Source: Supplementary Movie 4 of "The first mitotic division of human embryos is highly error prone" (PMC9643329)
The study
The authors film chromosomes in living, never-frozen human embryos donated to research, to follow the timing and fidelity of the first mitotic divisions after fertilisation.

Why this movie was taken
It shows one deselected embryo, 3215(v), during mitosis 1. Deselected embryos had an unexpected number of pronuclei (0, 1 or 3) at the fertilisation check and were unsuitable for treatment; the number for this embryo is not stated. The zona pellucida was removed and the embryo kept in 2 µM SiR-DNA, a far-red dye that reports DNA. Single greyscale panel, widefield fluorescence, ×40 oil objective. Stacks were 60 planes 1.5 µm apart; the matching figure uses maximum intensity projections, but whether the movie does is not stated. A clock in hours:minutes is printed at top left, from 00:00 to 02:15 h, about 15 min per frame; what time zero marks is not stated. No scale bar was seen in the frames supplied. Objects at the frame edges are not labelled.

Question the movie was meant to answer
How is the DNA distributed and organised over the course of this division?

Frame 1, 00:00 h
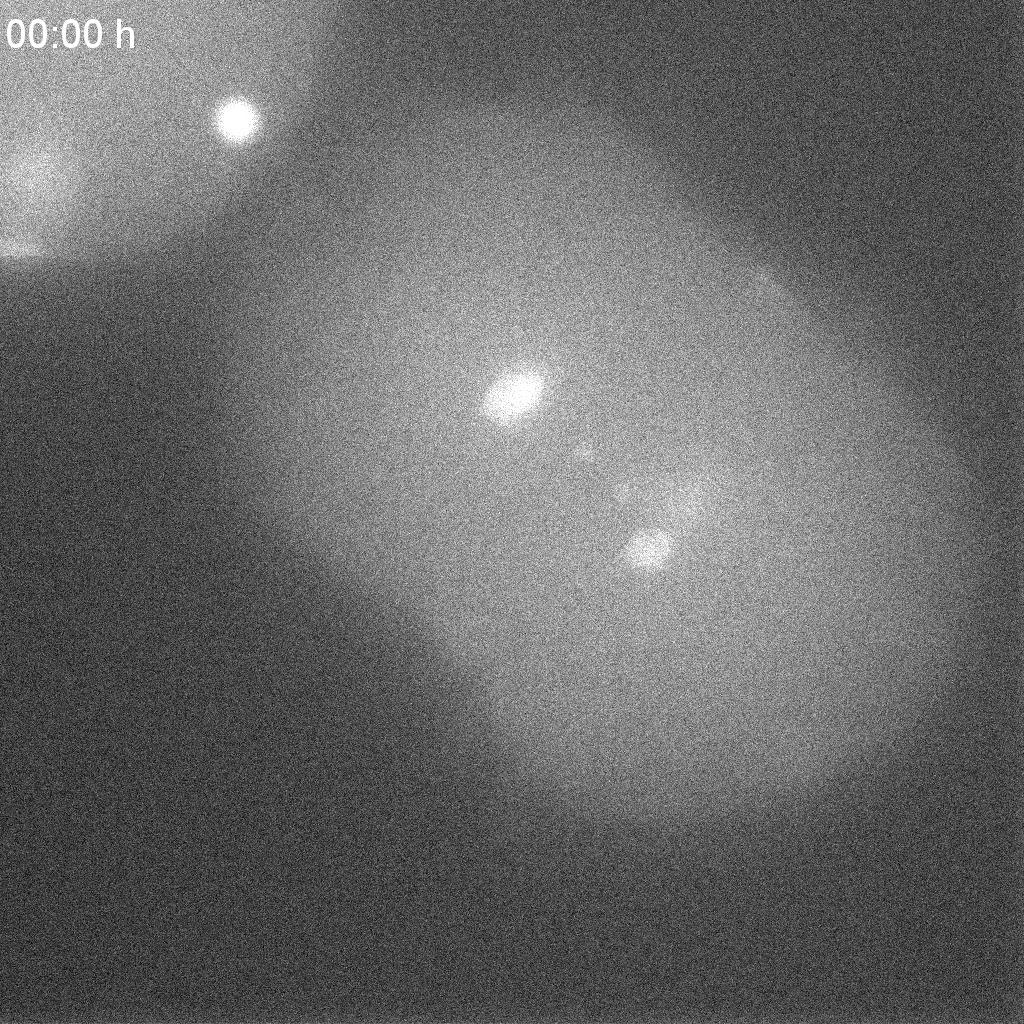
This is a human zygote in its first mitosis: one very large cell whose maternal and paternal chromosomes normally condense, gather on a spindle and split into two equal sets before cytokinesis makes two blastomeres. In work on other zygotes, the parental genomes can stay partly separate on a dual spindle, and human zygotes often missegregate chromosomes. An abnormal pronuclear number can add further risk through altered ploidy or centrosome number. SiR-DNA marks only DNA, so the spindle must be inferred; the movie asks where all the DNA ends up.

The embryo appears to be already in anaphase or telophase. Two compact DNA masses lie apart along its long axis, and the cell outline is drawn in on both flanks, roughly midway between them, as expected of an early cleavage furrow. Segregation looks imperfect: at least two small, faint DNA bodies sit between the masses, probably lagging chromosomes or fragments, and a diffuse patch beside the dimmer mass may be more DNA out of focus. The masses differ in size and brightness, which could mean unequal shares, or just different depth or orientation. Two chromosome groups that never joined remain a less likely alternative. A faint spot at the cortex near the furrow is unidentified, possibly polar-body DNA.

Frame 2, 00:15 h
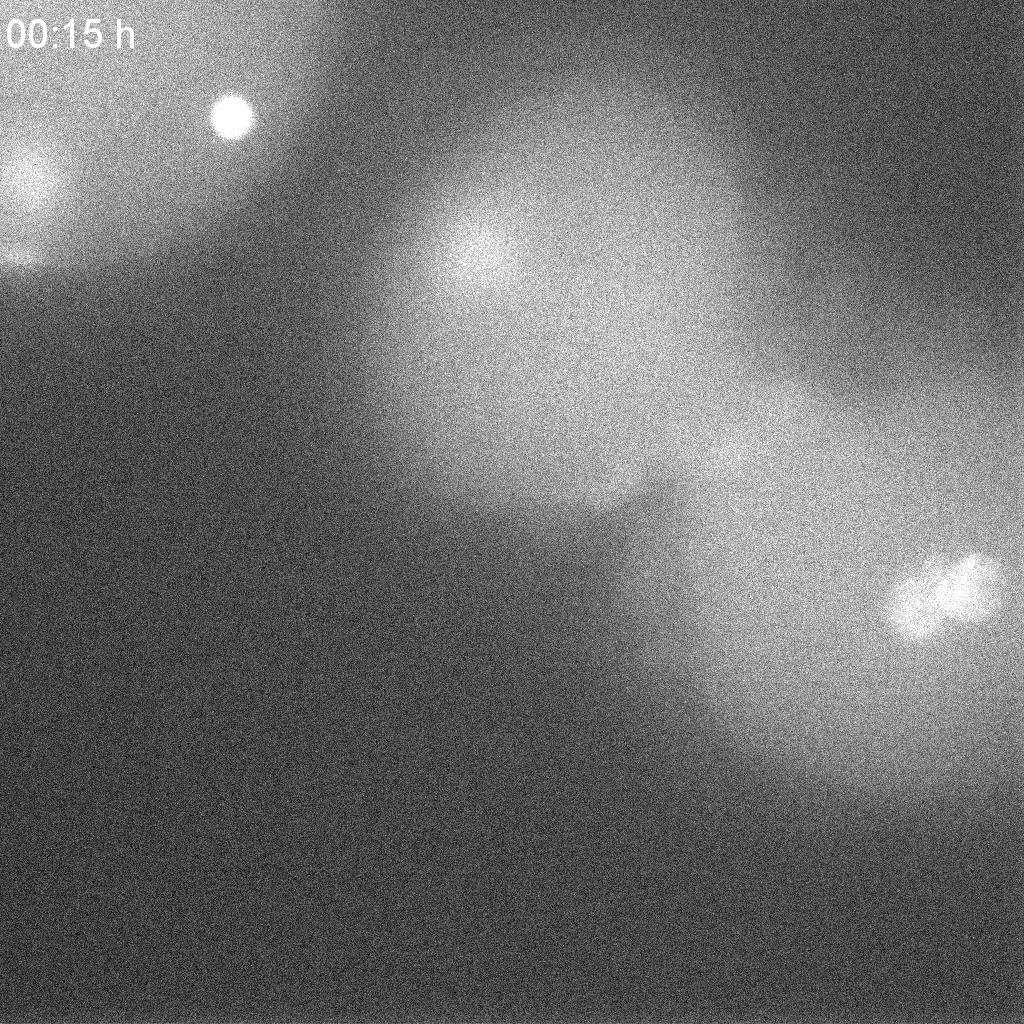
The zygote is cleaving in two: the furrow has cut deeply between the DNA masses, and both halves have rounded up to about the same width, joined at a narrower neck. This confirms that the embryo was in late anaphase or telophase. The masses now lie almost three times as far apart, one near the outer side of each forming blastomere, probably driven by spindle elongation and the cell reshaping as the actomyosin ring closes.

The mass that was dimmer is now larger, brighter and clearly lobed. It may be decondensing as nuclear envelopes reform, with its lobes being chromosome groups that have not merged into one nucleus; one lobe could be the diffuse patch seen beside it 15 minutes ago. Its sister is a blur, probably out of focus, so the earlier brightness difference is poor evidence of unequal shares.

The cortex at the division site has also become unstable: dim lobes now bulge outside the neck on both flanks, where the outline was smooth at 00:00 h. They are probably blebs or cytoplasmic fragments, forming while the furrow is still closing. The small bodies between the masses can no longer be identified, and brighter spots along the neck could be DNA left behind, polar-body DNA or folded cortex, so the fate of the stragglers remains open.

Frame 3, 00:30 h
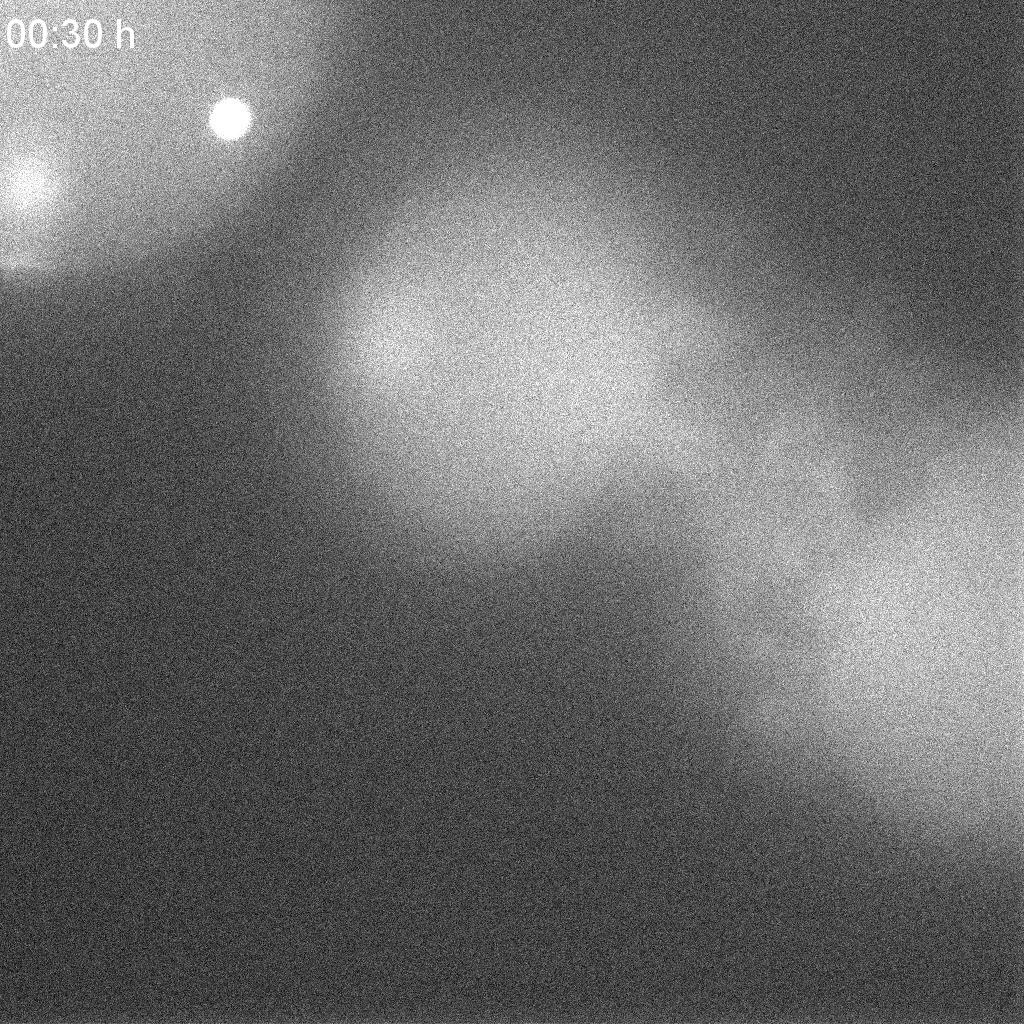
The two blastomeres have moved further apart and the zygote is probably finishing cytokinesis, although this blur cannot show whether the cytoplasmic bridge has been cut. Without a zona to hold them together, the daughters can spread as their cortex tightens and rounds them up. As far as they can be seen they are about equally wide, so the cytoplasm seems to have been shared evenly. In the daughter still fully in view, the DNA lies as a diffuse patch close to the outer cortex, opposite the division site.

The lobed DNA of the other daughter is no longer visible. That cell has shifted outward, so its chromosomes have probably left the field or focus, not dispersed. The neighbouring embryo stayed in place with its bright spot still sharp, which suggests this embryo itself moved.

The lobes that bulged beside the neck have become a dim, uneven cluster filling the gap between the daughters. Several small lobes are visible in it, which suits blebs or cytoplasmic fragments better than one out-of-focus third cell. A third cell would suggest multipolar division, but no distinct DNA is resolved there, so the stragglers' fate and the lobed mass's nuclear reassembly remain untested.

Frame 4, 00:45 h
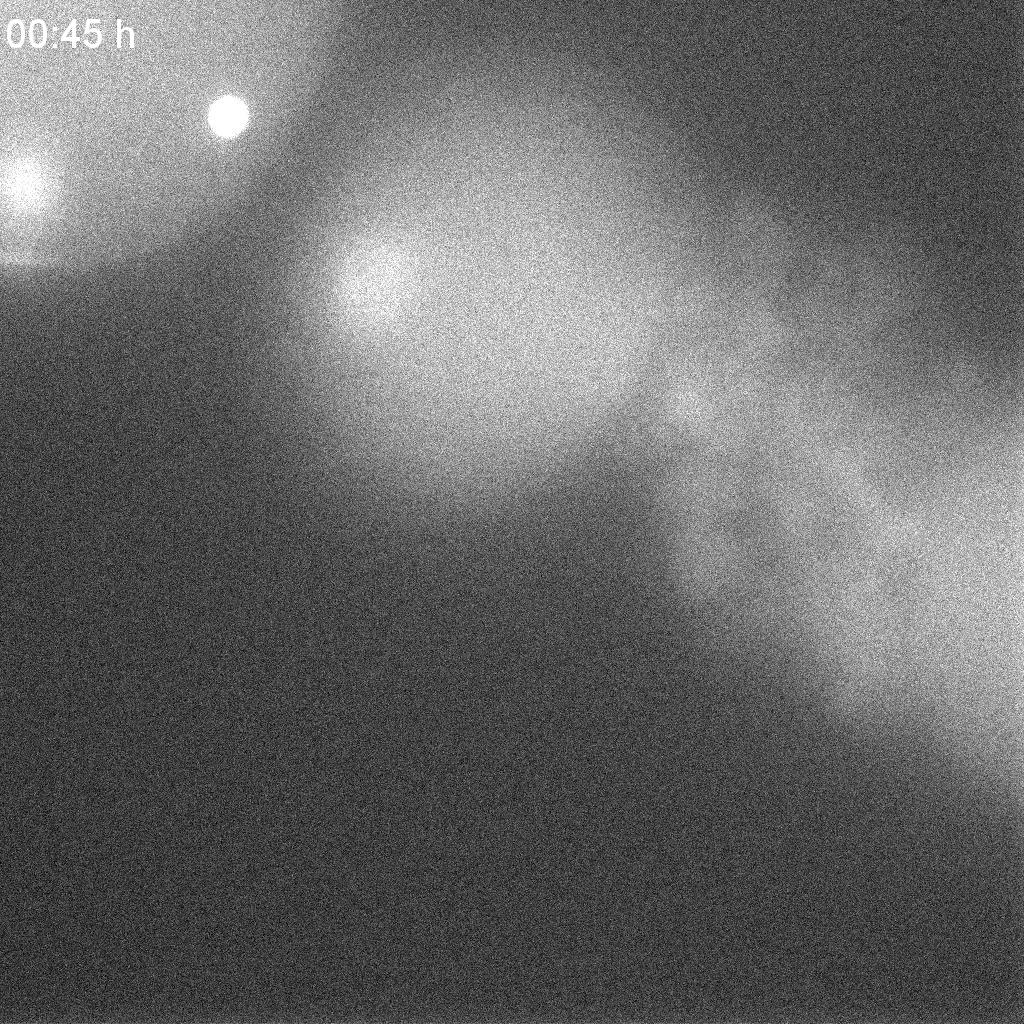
The daughter in view now holds one compact DNA mass, probably a nucleus re-forming as its chromosomes gather and a nuclear envelope closes around them. The diffuse patch has become a brighter, roughly round body, although better focus could account for much of that. It has moved along with its cell and still lies against the outer cortex, where anaphase left it, so it shows no sign yet of the move toward the cell centre usual in interphase.

Between the daughters, the cluster of small rounded lobes is now clearer. This makes a single third blastomere less likely and favours blebs or cytoplasmic fragments shed around the cleavage plane, as is common in human embryos. One lobe beside the daughter in view has a faint brighter spot, possibly a straggling chromosome or polar-body DNA, but overlapping cytoplasm could look the same.

The other daughter has moved further out of the field, with no DNA resolved, so the two shares cannot be compared.

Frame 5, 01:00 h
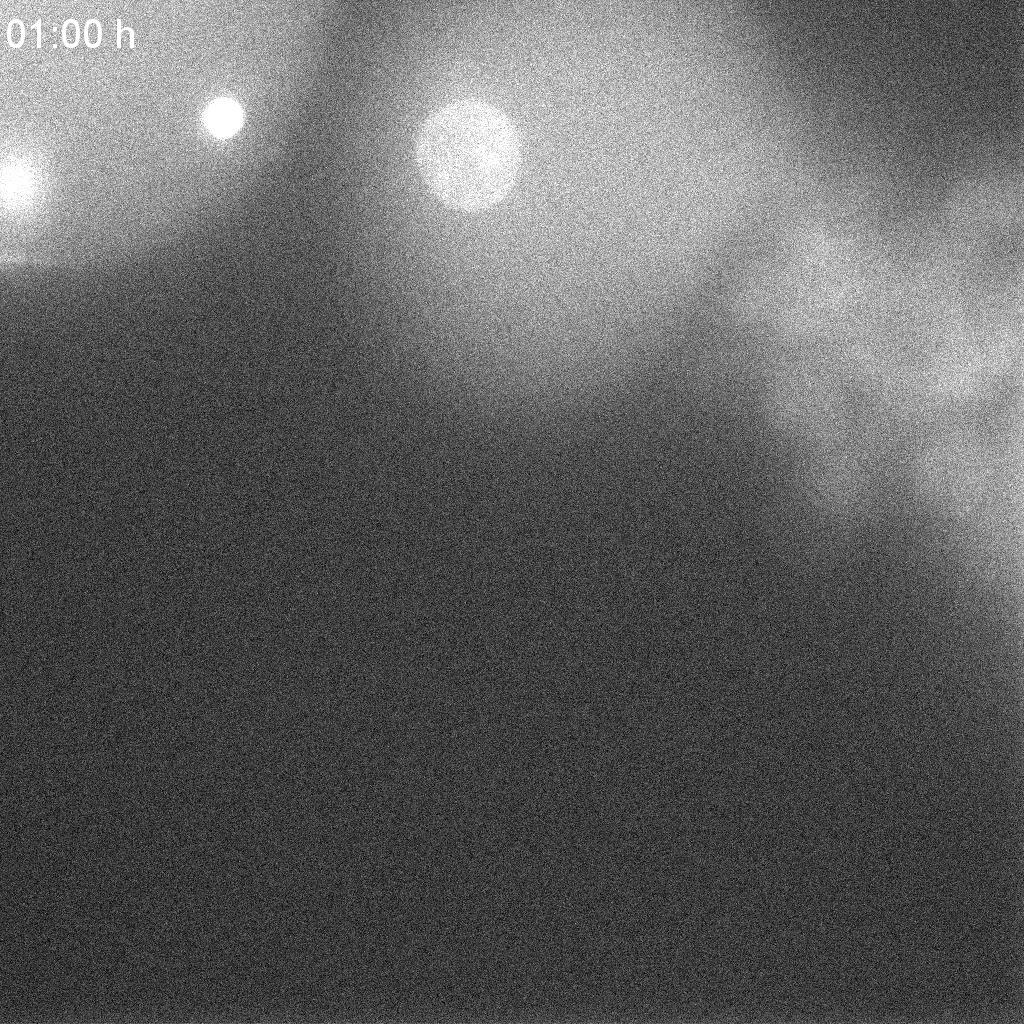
The daughter in view has rebuilt a single interphase-like nucleus. Its DNA now fills a smooth, sharply bounded, nearly round body, wider than the blurred mass of 15 minutes ago, with fine mottling instead of separate chromosomes. A boundary this smooth suggests that a nuclear envelope has sealed around the chromatin, which is probably decondensing as the nucleus imports protein and swells. Better focus explains the sharper edge and probably some of the apparent growth, so the nucleus may have formed earlier. A very faint, blurred patch touches its edge, on the flank away from the cleavage site; it could be a little DNA left outside the nucleus and out of focus, but here it barely exceeds the cytoplasm. A round nucleus need not hold a correct chromosome set.

The nucleus remains off-centre, about three quarters of the way from the cell centre to the cortex, on the side away from the cleavage site. The daughter and its adjoining lobes have shifted together while the neighbouring embryo has stayed almost still, so they probably remain attached. The lobes persist, which favours fragments over transient blebs, but the faint spot seen in one of them earlier is no longer distinct. The other daughter is almost out of view, leaving the two DNA shares uncompared.

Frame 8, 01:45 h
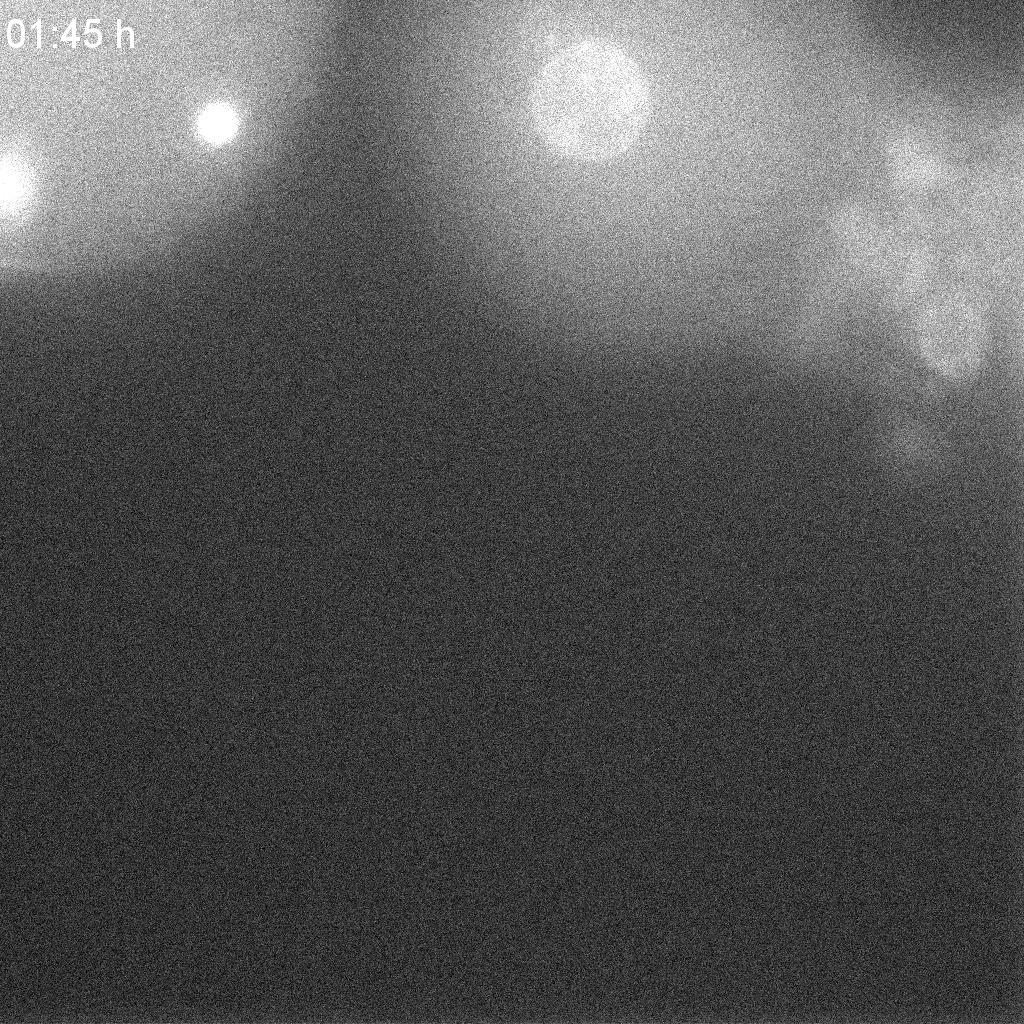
The daughter in view is now in interphase, but not all its DNA is in one nucleus. From 01:15 h, two small touching bodies, together about a fifth as wide as the nucleus, sit against its edge on the side away from the cleavage site. They are still there at 01:30 h and, fainter, now, and they have travelled with the nucleus. That persistence makes micronuclei the best reading: chromosomes or fragments left out when the main envelope closed. Cytoplasm or a polar body lying over the cell is less likely. Lagging chromosomes can become micronuclei after the first human mitosis (PMC11199590), and the bodies between the masses at 00:00 h are possible sources. Those lay toward the division site, however, and these lie on the far side, so no continuous path links them.

The main nucleus is still growing: it is about 12% wider than at 01:00 h, roughly 40% more volume if spherical, with sharp edges in both views, probably through nuclear import and chromatin decondensation. It has also moved inward, from about three quarters to under half of the cell radius from the centre, which suggests centring, perhaps by microtubule-based pulling.

Among the lobes, one is now a distinct oval, dimmer than the nucleus, and another holds a diffuse bright patch. The oval could be a cytoplasmic fragment coming into focus or a small nucleus enclosing little DNA. The other daughter's DNA remains unseen.

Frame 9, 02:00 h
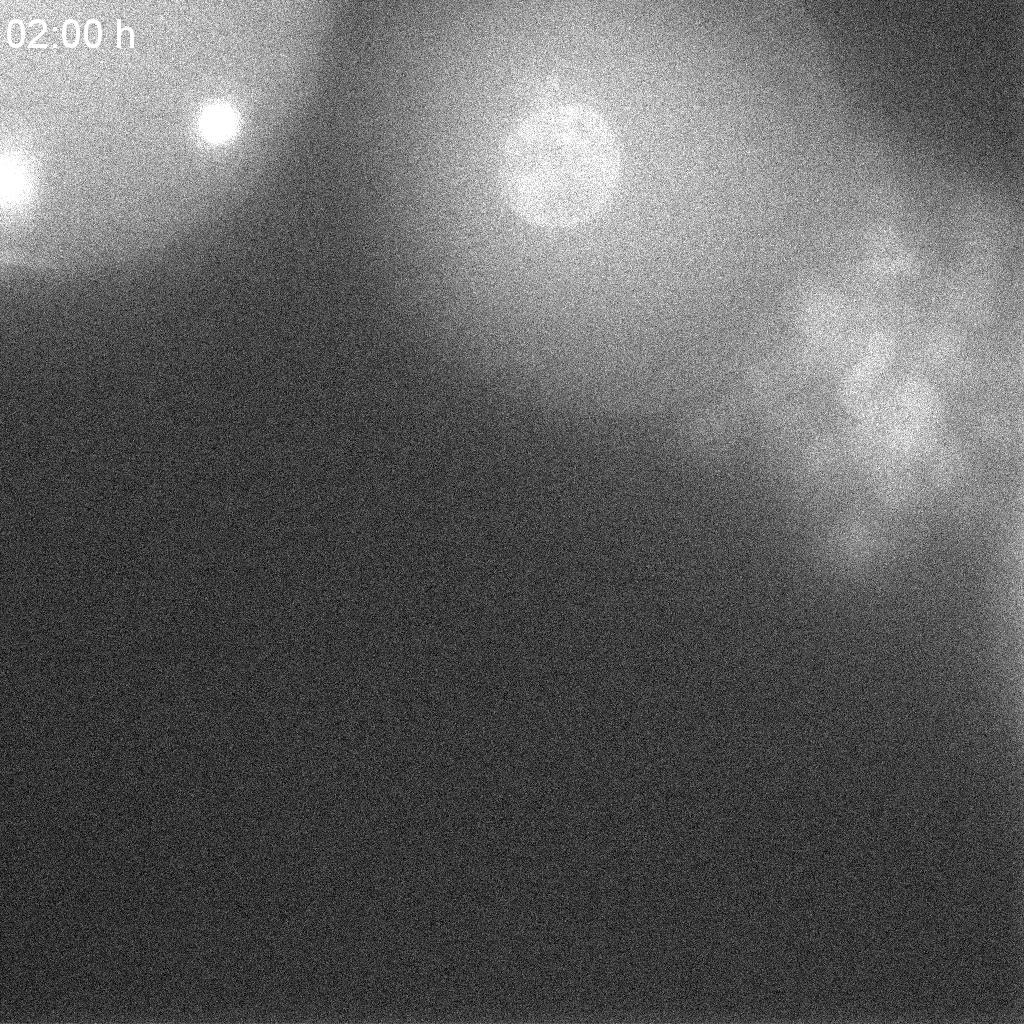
The daughter in view stays in interphase, and its nucleus is still swelling, now slowly: it is 4-5% wider than 15 minutes ago, still single and nearly round. Slightly dimmer patches in its chromatin could be nucleolar precursor bodies, which exclude DNA, but noise limits that reading. A small DNA body still sits against the nuclear edge, on the same general side as before. It has now been followed for 45 minutes while the nucleus moved, which strengthens the micronucleus reading, although no envelope marker shows that it is enclosed. It has not visibly fused with the nucleus, and only one body is now distinct.

The nucleus, cell outline and lobes have moved a similar distance in the same direction while the neighbouring embryo stayed put. The whole embryo has therefore drifted and perhaps turned slightly, and this interval adds little to the earlier nuclear centring.

Several lobes now show brighter patches, including a small elongated body beside a larger rounded one, probably the former oval. They could be DNA-containing fragments or micronuclei from scattered chromosomes, or simply overlapping cytoplasm with background dye. A glow beyond them, at the edge of view, may be the other daughter, but its DNA remains unseen.

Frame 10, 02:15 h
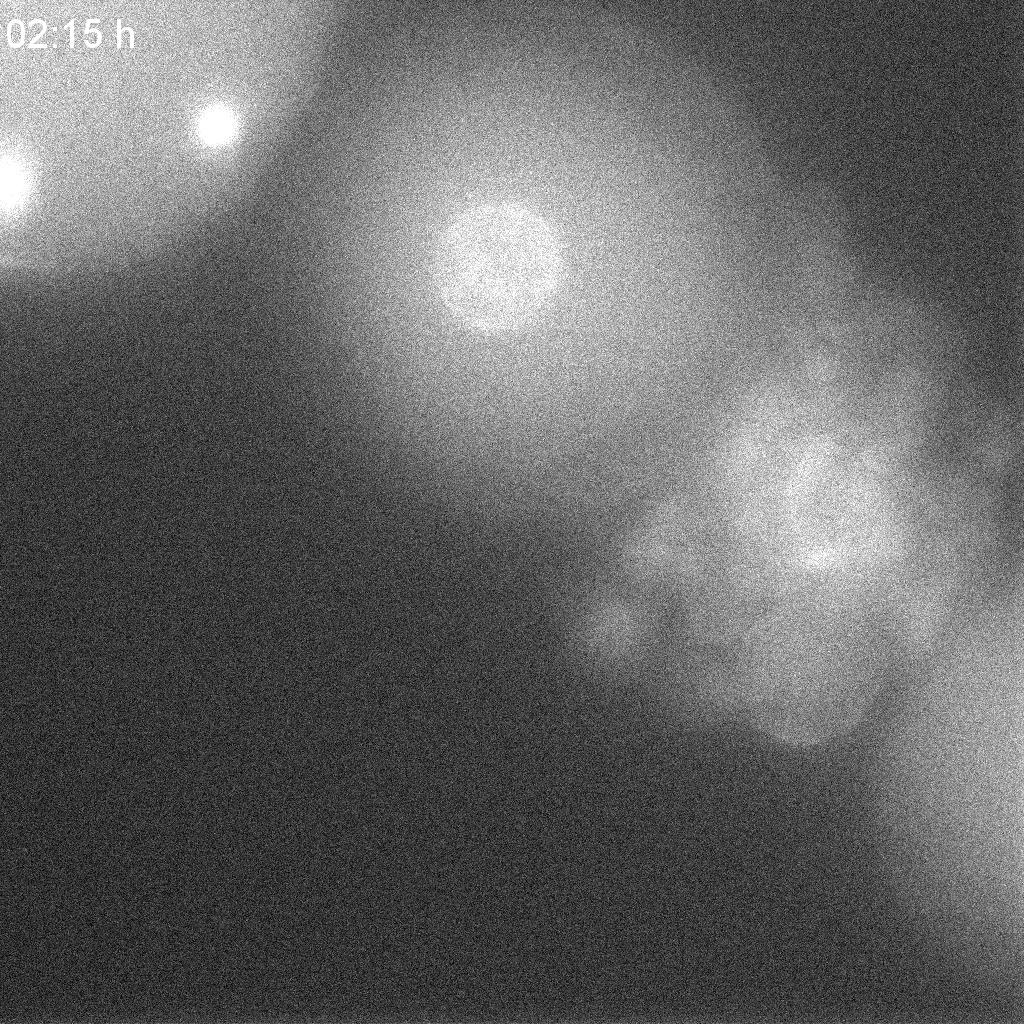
The daughter in view stays in interphase with one round, finely mottled nucleus, still probably importing protein and decondensing its chromatin. That nucleus is up to about 4% wider than 15 minutes ago, roughly a tenth more volume if spherical, so the slow swelling appears to continue, although a small focus change could produce part of this. It now lies only about a third of the cell radius from the centre, which extends the inward trend since 01:00 h. The small body beside it is no longer distinct from the cytoplasm. After staying beside the nucleus from 01:15 to 02:00 h it has probably gone out of focus or turned behind the nucleus; fusion with the nucleus is possible but was not seen.

The nucleus and lobes have again moved together, bringing the other daughter's rim back into view. The lobes therefore still lie between the two daughters, which supports cytoplasmic fragmentation around the division site. One has a crisp, rounded edge like a membrane-bound fragment. Another shows a partial ring with a patch nearly as bright as the nucleus, possibly a little enclosed DNA or just overlapping fragment edges.

The movie thus ends with most of one daughter's visible DNA in a single nucleus and a small part probably left in micronuclei. The other daughter's share and the stragglers' fate are unresolved, so equal segregation cannot be judged.

